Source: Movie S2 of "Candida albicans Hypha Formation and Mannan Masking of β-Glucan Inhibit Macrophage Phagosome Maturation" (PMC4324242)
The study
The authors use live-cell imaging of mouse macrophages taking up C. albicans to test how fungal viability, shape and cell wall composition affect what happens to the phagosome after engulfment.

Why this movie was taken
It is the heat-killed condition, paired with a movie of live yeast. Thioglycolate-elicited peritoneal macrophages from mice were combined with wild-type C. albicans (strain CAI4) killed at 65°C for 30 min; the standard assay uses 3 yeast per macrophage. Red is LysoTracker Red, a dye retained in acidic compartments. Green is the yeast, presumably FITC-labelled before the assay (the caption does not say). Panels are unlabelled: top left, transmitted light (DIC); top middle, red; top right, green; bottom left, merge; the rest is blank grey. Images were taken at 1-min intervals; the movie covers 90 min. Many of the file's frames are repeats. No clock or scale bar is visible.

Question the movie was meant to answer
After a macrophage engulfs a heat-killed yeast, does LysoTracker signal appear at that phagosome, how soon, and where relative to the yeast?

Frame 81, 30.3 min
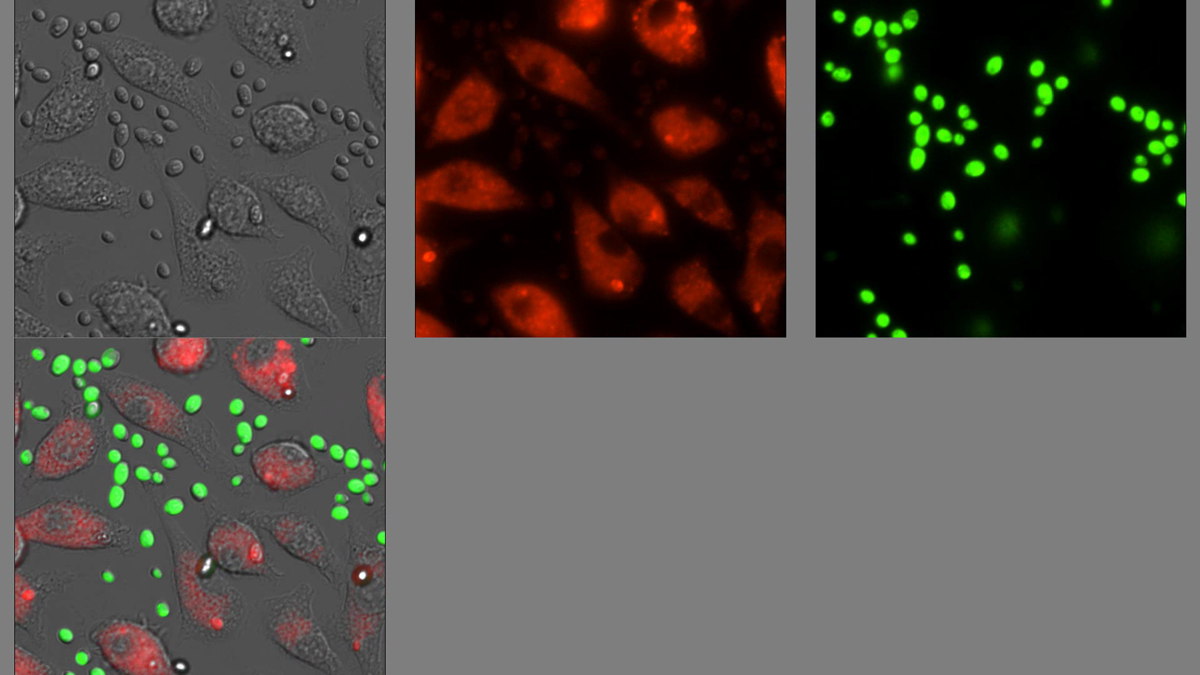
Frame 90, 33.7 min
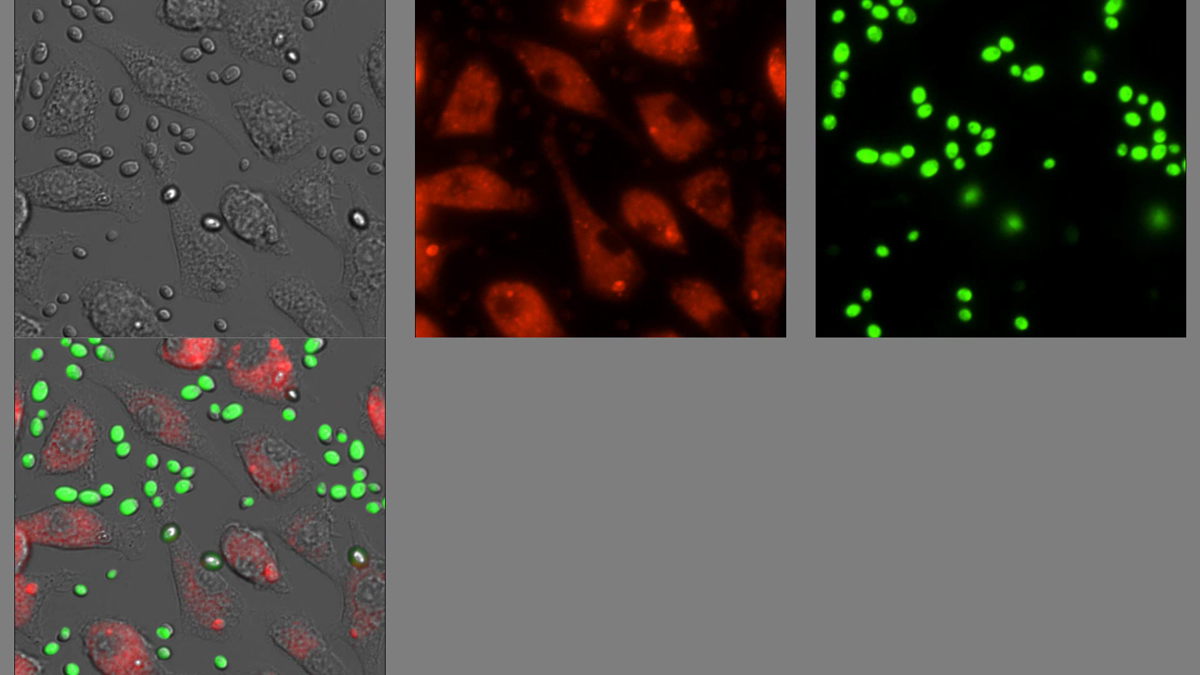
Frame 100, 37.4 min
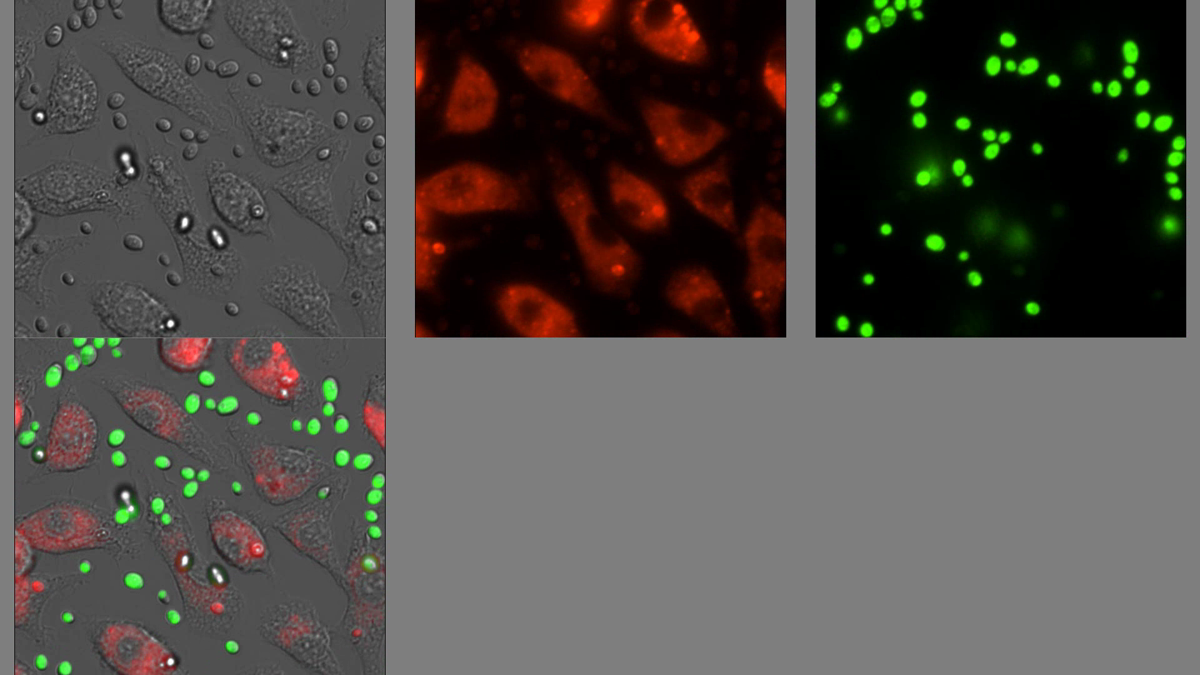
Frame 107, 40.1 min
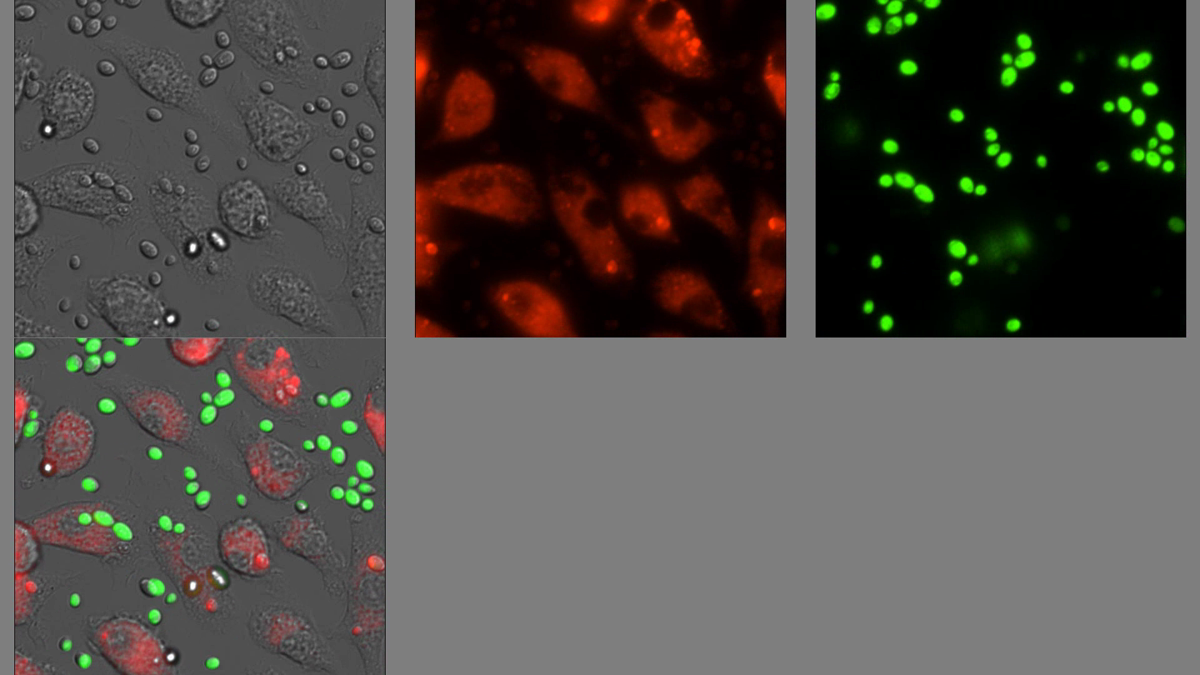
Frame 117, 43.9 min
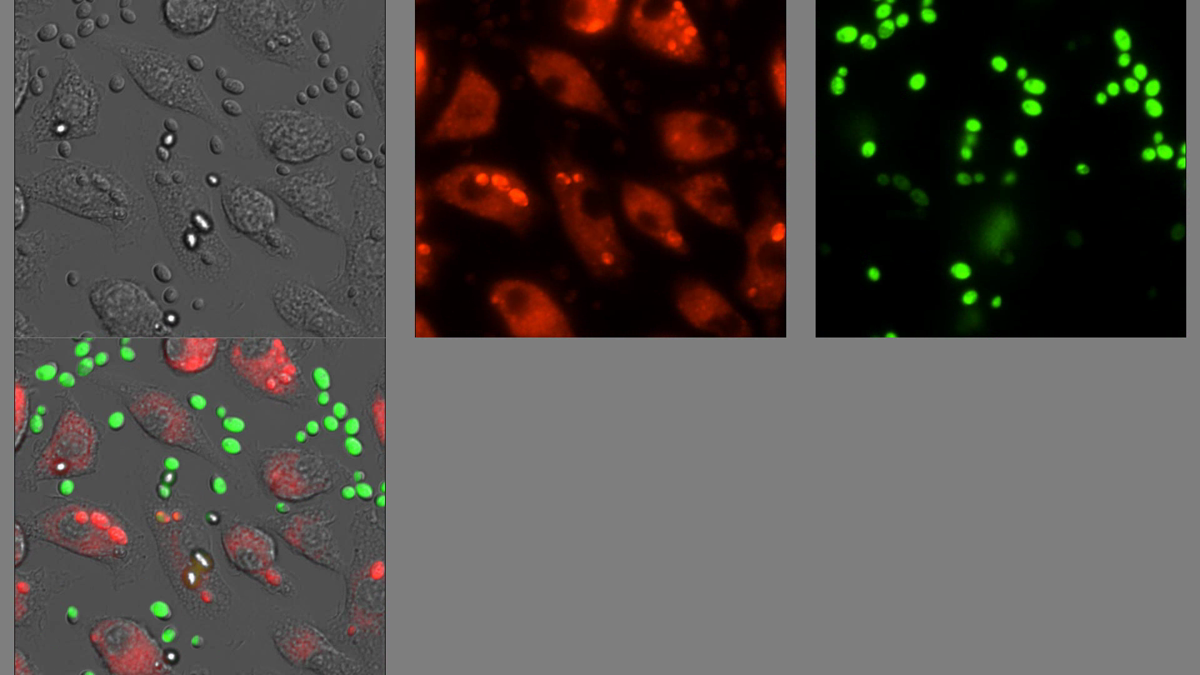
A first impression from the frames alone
A phagosome holding dead yeast gains and loses acidity repeatedly before becoming stably acidic. Seen (from the close-up notes): both yeast carry LysoTracker with dim label at about 31.8-32.9 min, none with bright label at 33.7 min, LysoTracker again at 34.8, loss by 35.6, a rise at 40.8, loss at 42.0, then lasting signal from 43.9 min. The contact sheets agree at the sampled times: the pair is bright at 33.7 and 40.1 min, dim at 43.9 min, and fainter afterwards. Two signals move in opposite directions while the yeast stay in focus, so a focus shift is unlikely. Known: pH crashes in Candida phagosomes are linked to hyphae stretching the membrane. These yeast are killed and do not grow, so that cause is unavailable. Inference: the compartment is a leaky or reopening cup that can acidify before final closure. Another possibility is an acidic space held against the yeast by lysosome secretion, without full sealing. The shared timing suggests one compartment or one common opening.

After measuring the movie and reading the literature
Dead-yeast phagosome acidifies and neutralises three times first
In one macrophage, the space around a pair of heat-killed yeast turned acidic and lost that acidity within about a minute, several times over, before it stayed acidic, so early acidification during uptake can be undone even when the fungus cannot grow.

A new phagosome is expected to acidify and stay acidic. In this movie of heat-killed Candida, one touching pair of yeast, 1 of 5 uptake events followed, does not. Why it does not cannot be tested here: nothing in the movie reports a seal, a tear or access to the medium.

What is seen: LysoTracker appears on both yeast at 31.8-32.9 min, vanishes at 33.7, returns at 34.8, vanishes from 35.5 to 40.1, returns at 40.8, vanishes at 42.0, and from 42.7 min rises to a lasting plateau. The green label, which behaves like acid-quenched FITC, falls in the acid images and comes back close to display white. The mirror is not perfect: at 32.9 min green is partly back while red peaks.

The usual artefacts fail. The pair keeps its shape; its edges stay 2.25-3.6 px wide, acid or neutral, except one failed fit, against 6.5-8.75 px for defocused yeast. Some 40 other yeast per image hold steady. A neighbouring chain of three acidifies from frame 109 and carries on while the pair reverses; that chain is the paper's Fig 1B. Of the four events without reversal, only this chain was in focus well before onset.

In the live-yeast movie, 4 of 5 hand-followed yeast also reverse, chosen because they changed: C and D near uptake, A and B repeatedly when apparently inside, while free yeast do not dip with them. An automatic count there showed no contrast with free tracks, probably from track swaps, and steps coincide between cells slightly more than chance, p = 0.12. S1 rests on green alone.

The kind of event is known. Westman et al. described 'pH flashes' around live Candida hyphae at 3 h and attributed them to hyphal stretching. New here is one pair that cannot grow, reversing within about 11 min of first acid signal, at the cell's thin leading process and edge. Sealing, reopening and resealing explains the shared, quick losses (inference, 45%); a tear in a sealed phagosome is close behind (35%), helped by S1 yeast A and B. An open cup merely holding acid is unlikely, since open cups round hyphae did not concentrate an acid dye. So the stage-1 observation is confirmed and its cause only partly supported.

The paper gives one time to first LysoTracker per phagosome, or percentages at fixed times, which hide reversals; I found none reported. An impermeant quencher in the medium plus a tear marker, imaged every few seconds, would decide.

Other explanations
1. Tear and repair (or a transient large leak) of an already sealed phagosome, the 'pH flash' of PMC6134096. For: same sudden repeated kinetics; S1 yeast A and B. Against: the published cause is hyphal expansion, impossible for dead yeast; the losses here cluster around uptake. About 35%; these dyes cannot separate it from reopening.
2. Proton leak or pump stop without a hole. For: needs no opening. Against: near-complete loss and return within about 1 min each. About 12%.
3. Acid held against the yeast by lysosome secretion without a seal. For: edge position. Against: strong dye within both yeast; open cups did not retain acid in PMC5897098. About 5%.
4. Focus, swap, lamp flicker, splice. Against: edge width, geometry, steady free yeast, neighbour chain. Under 3%. For S1, steps of A, B and C coincide 6 times against 3.6 expected by shifting the traces (p = 0.12): not significant, but a small shared cause there is not excluded.

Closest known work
Nearest: PMC6134096 (Westman 2018; opened, passages). Series of rapid reversible pH changes, up to 6 per phagosome, in RAW cells 3 h after uptake of live C. albicans with hyphae, read as tears and repair from hyphal expansion; yeast-locked cells kept acidity over 4 h. Same: repeated fast loss and regain of acidity. What is left as new: a dead, non-growing particle, and reversals within about 11 min of first acid signal around uptake (1 pair).
PMC5897098 (Maxson 2018; opened, passages): unsealed phagosomes round hyphae fail to concentrate an acid dye.
PMC7713255 (opened, passages): lysosome insertion keeps phagosomes with growing hyphae intact.
PMC7829662 (review; opened, keyword passages): new phagosomes start at outside pH and acidify gradually.
PMC2699028 (beads in epithelial cells) and PMC9538179 (C. neoformans pH): search-result abstracts only.

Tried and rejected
Yeast swap: rejected by geometry. Focus: edge widths. Global flicker or splice: free yeast and chain steady. Cross-cell synchrony in S1: 6 coincidences against 3.6, p = 0.12. Automatic step counting in S1 went against a contrast: 7 ups/14 downs in 10 cell-covered tracks (349 track-frames) versus 9/12 in 14 free tracks (312); swaps between touching yeast are the likely reason but this was not proven, so S1 rests on hand positions. Two tracks classed as free both dip at frame 179, unexplained. The a check trace for A drifted and is replaced by a check. Later points of 'lowB' and 'right' in S2 drifted and are not used. Of the four non-reversing S2 events, three were out of focus above the plane until near onset, so earlier reversals could be missed.

